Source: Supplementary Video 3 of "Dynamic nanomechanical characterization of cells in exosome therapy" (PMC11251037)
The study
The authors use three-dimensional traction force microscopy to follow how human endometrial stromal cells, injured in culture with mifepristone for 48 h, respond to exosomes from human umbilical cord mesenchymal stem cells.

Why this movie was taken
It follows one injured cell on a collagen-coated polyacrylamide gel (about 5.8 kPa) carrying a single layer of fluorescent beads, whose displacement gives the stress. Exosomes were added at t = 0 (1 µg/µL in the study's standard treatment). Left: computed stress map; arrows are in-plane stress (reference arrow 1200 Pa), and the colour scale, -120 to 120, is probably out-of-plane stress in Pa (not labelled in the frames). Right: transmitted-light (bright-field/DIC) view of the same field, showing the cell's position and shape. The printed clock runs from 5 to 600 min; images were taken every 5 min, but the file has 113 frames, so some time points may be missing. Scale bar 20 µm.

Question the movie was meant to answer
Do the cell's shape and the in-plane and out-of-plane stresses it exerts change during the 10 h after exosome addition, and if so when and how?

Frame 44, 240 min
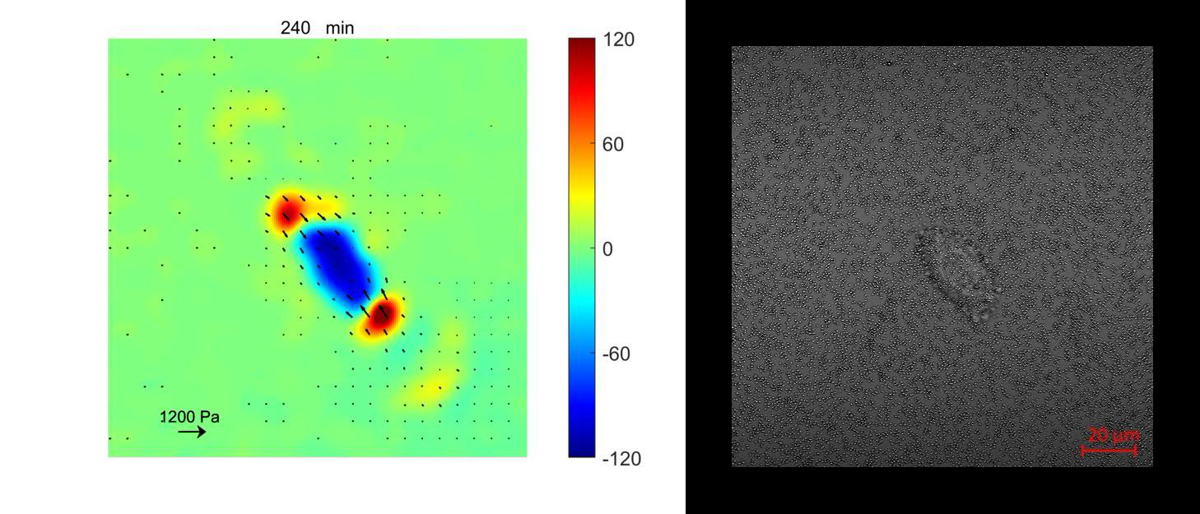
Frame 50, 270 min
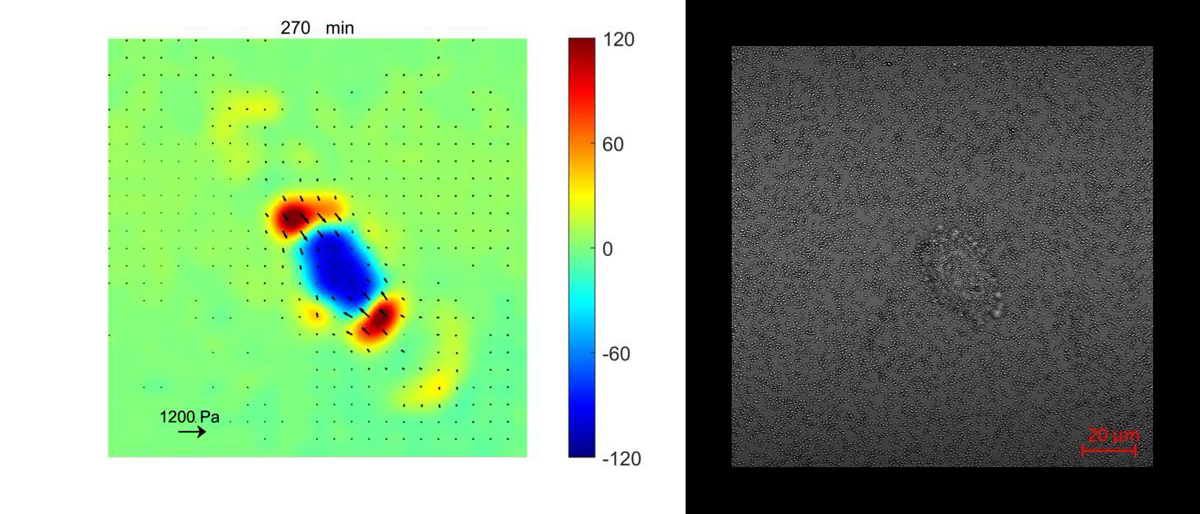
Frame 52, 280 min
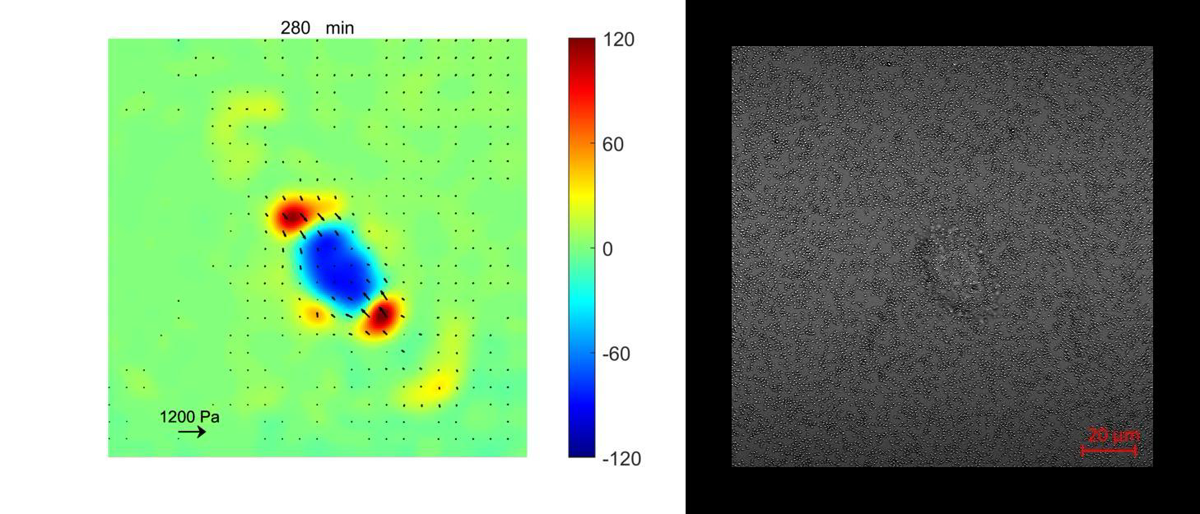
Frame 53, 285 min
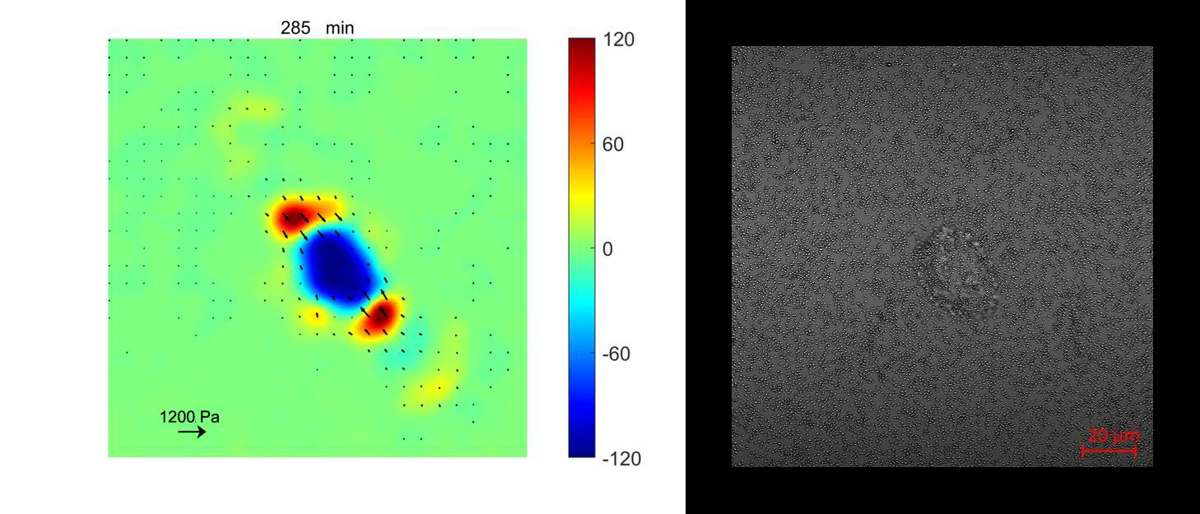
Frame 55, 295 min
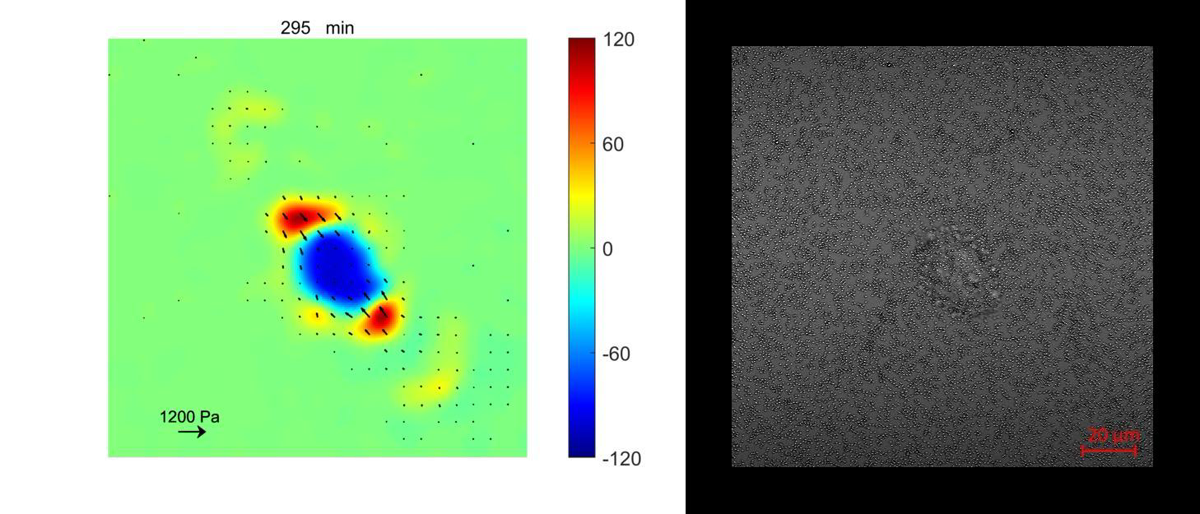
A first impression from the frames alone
Reversible rounding with marginal knobs, about two hours long, ending in rapid respreading without visible division. Seen: a spindle cell becomes a knobbly oval by 230 min and stays rounded until about 355 min. It then flattens within about 20 min (body stress from about -90 to -25) and pulls again as one dipole by 395 min. Background: rounding with blebbing in a drug-injured cell is often read as early death, and the duration also suits mitotic rounding. Inference: it could be reversal of an early death programme (anastasis), mitotic slippage or failed cytokinesis, or a purely contractile blebbing episode. Each would change how 'recovery' in this therapy assay is read. The background does not predict an excursion like this, and exosome causation is untested.

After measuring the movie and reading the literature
Injured cell rounds, blebs, then spreads again
About four hours after exosomes were added, one drug-injured uterine stromal cell became a blebbing oval for about two hours and then spread out again; this is the event the movie was published to show, and the paper attributes such events to a surge of contraction.

What cannot be tested comes first. This cell carries no caspase reporter, no DNA label and no inhibitor, and no vehicle movie is supplied. Its cause and nuclear fate are therefore inference from the paper's other experiments.

The observation is right, for one cell. A smooth spindle becomes a beaded oval by 230 min, stays so until about 355 min, then flattens into a faint angular sheet. The stress map agrees: median length 96 um before 130 min, 38.5 um from 230 to 355 min, 101 um after 400 min; median body stress -23, -63 and -23. Stress falls from -60 at 355 min to -21 at 375 min. Bright field and beads agree and drift is small, so artefact is unlikely.

Two measurements complicate a simple story. Stress dips just as the cell rounds (-54 at 210 min, -36 at about 222), suggesting that an attachment gave way, and the extra out-of-plane stress is not kept after respreading. No furrow or second outline is visible, but the spread cell is too faint to exclude two nuclei.

In Video 5, 4 of 4 arrowed cells respread, 2 of them seen going spread-compact-spread, and 0 of 4 seen to divide. Video 4 shows rounding but stops at 3 h. The one exosome-treated cell of Video 2 stays a spindle.

The paper already plots this cell, with the onset dip and the 375 min minimum (Fig 3d,e), and names the event transient rounding. It also tests exosome dependence, contrary to the first reader's remark: about 45% rounded with MSC exosomes, against about 5-10% in its controls. A ROCK inhibitor reduces rounding, calyculin A increases it, RhoA-GTP rises, and blebs contain myosin IIA.

Of the reader's three suggestions, a contractile blebbing episode is best supported, about 80% for this cell. Death reversal stays open at about 9%, because most injured cells in the model are annexin- or PI-positive (Fig 2e,f) and recovery after blebbing is known; bulk apoptosis does not change at 2 h, which does not settle single cells. Hidden or skipped division is about 7%. Blebbing without death is known elsewhere, and rapid rounding is expected to leave surplus membrane in knobs.

Nothing in the observation is new. What remains is narrow: nuclei and caspase activity through the round trip, which I did not find tested in the passages read. The score is low.

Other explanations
1. Reversal of early apoptosis (anastasis), about 9%. For: well over half of the injured 'model' cells are annexin- or PI-positive (viability about 37%, Fig 2e,f); mifepristone raises cleaved caspase-3; blebbed, shrunken cells can recover. Against: rounding appears with MSC exosomes and not with control exosomes after drug removal; force is high while round; bulk apoptosis does not change at 2 h, though a bulk test cannot rule out single cells. Untested in this cell.
2. Mitotic rounding with slippage, failed cytokinesis or hidden division, about 7%. For: the two-hour duration; the paper itself compares the event to mitotic rounding. Against: about 45% rounded in 3 h is too many for mitosis (inference); blebs throughout; no furrow; 0 of 4 arrowed cells in Video 5 seen to divide. No DNA label.
3. Phototoxicity or spontaneous rounding, about 3%. Control dishes show 5-10% rounded cells, so a chance event in one cell is possible.
4. Imaging or calculation artefact, about 1%. Bright field and bead map agree; drift is small.

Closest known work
Nearest: PMC11251037 (opened), the source paper: same cell, same event, same timing, and a tested contractile explanation at population level. Nothing in the observation is left as new; only the untested single-cell fate question (caspase, nuclei) remains.
PMC7204211 (opened, keyword passages): same cells, drug and exosome type; lower apoptosis and cleaved caspase-3 with exosomes; no rounding in the passages read.
PMC9016622 (opened, passages): thrombin-induced blebbing without more death over 5 h; different cell and trigger.
PMC4807848 (opened, passages): rounding stores spare membrane as bleb-like protrusions; no exosomes.
PMC6170572 (opened, passages): anastasis, including recovery after blebbing; different trigger.
PMC7614879 (opened, passages): mitotic rounding and respreading into two daughters; no daughters are seen here.
PMC5425256 (abstract only): ROCK-driven contraction and blebbing during viral infection.

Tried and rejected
Drift, level change and near-duplicate frames: none that matter. Furrow or second outline in subtracted bright field: none, but visibility after 375 min is too poor to be decisive. Frame-to-frame bright-field activity as a bleb measure: too noisy to use. Body length in spread phases jumps where the threshold breaks a thin body, so medians are given. Same map measurement on Video 2 (background offset removed): width 7-12 um, minimum -23 to -36, no excursion, though its length readings are fragmented. The paper's in-plane force was not remeasured. Rounded fractions in Video 4 were not counted. One montage script returned nothing and was replaced by checks.

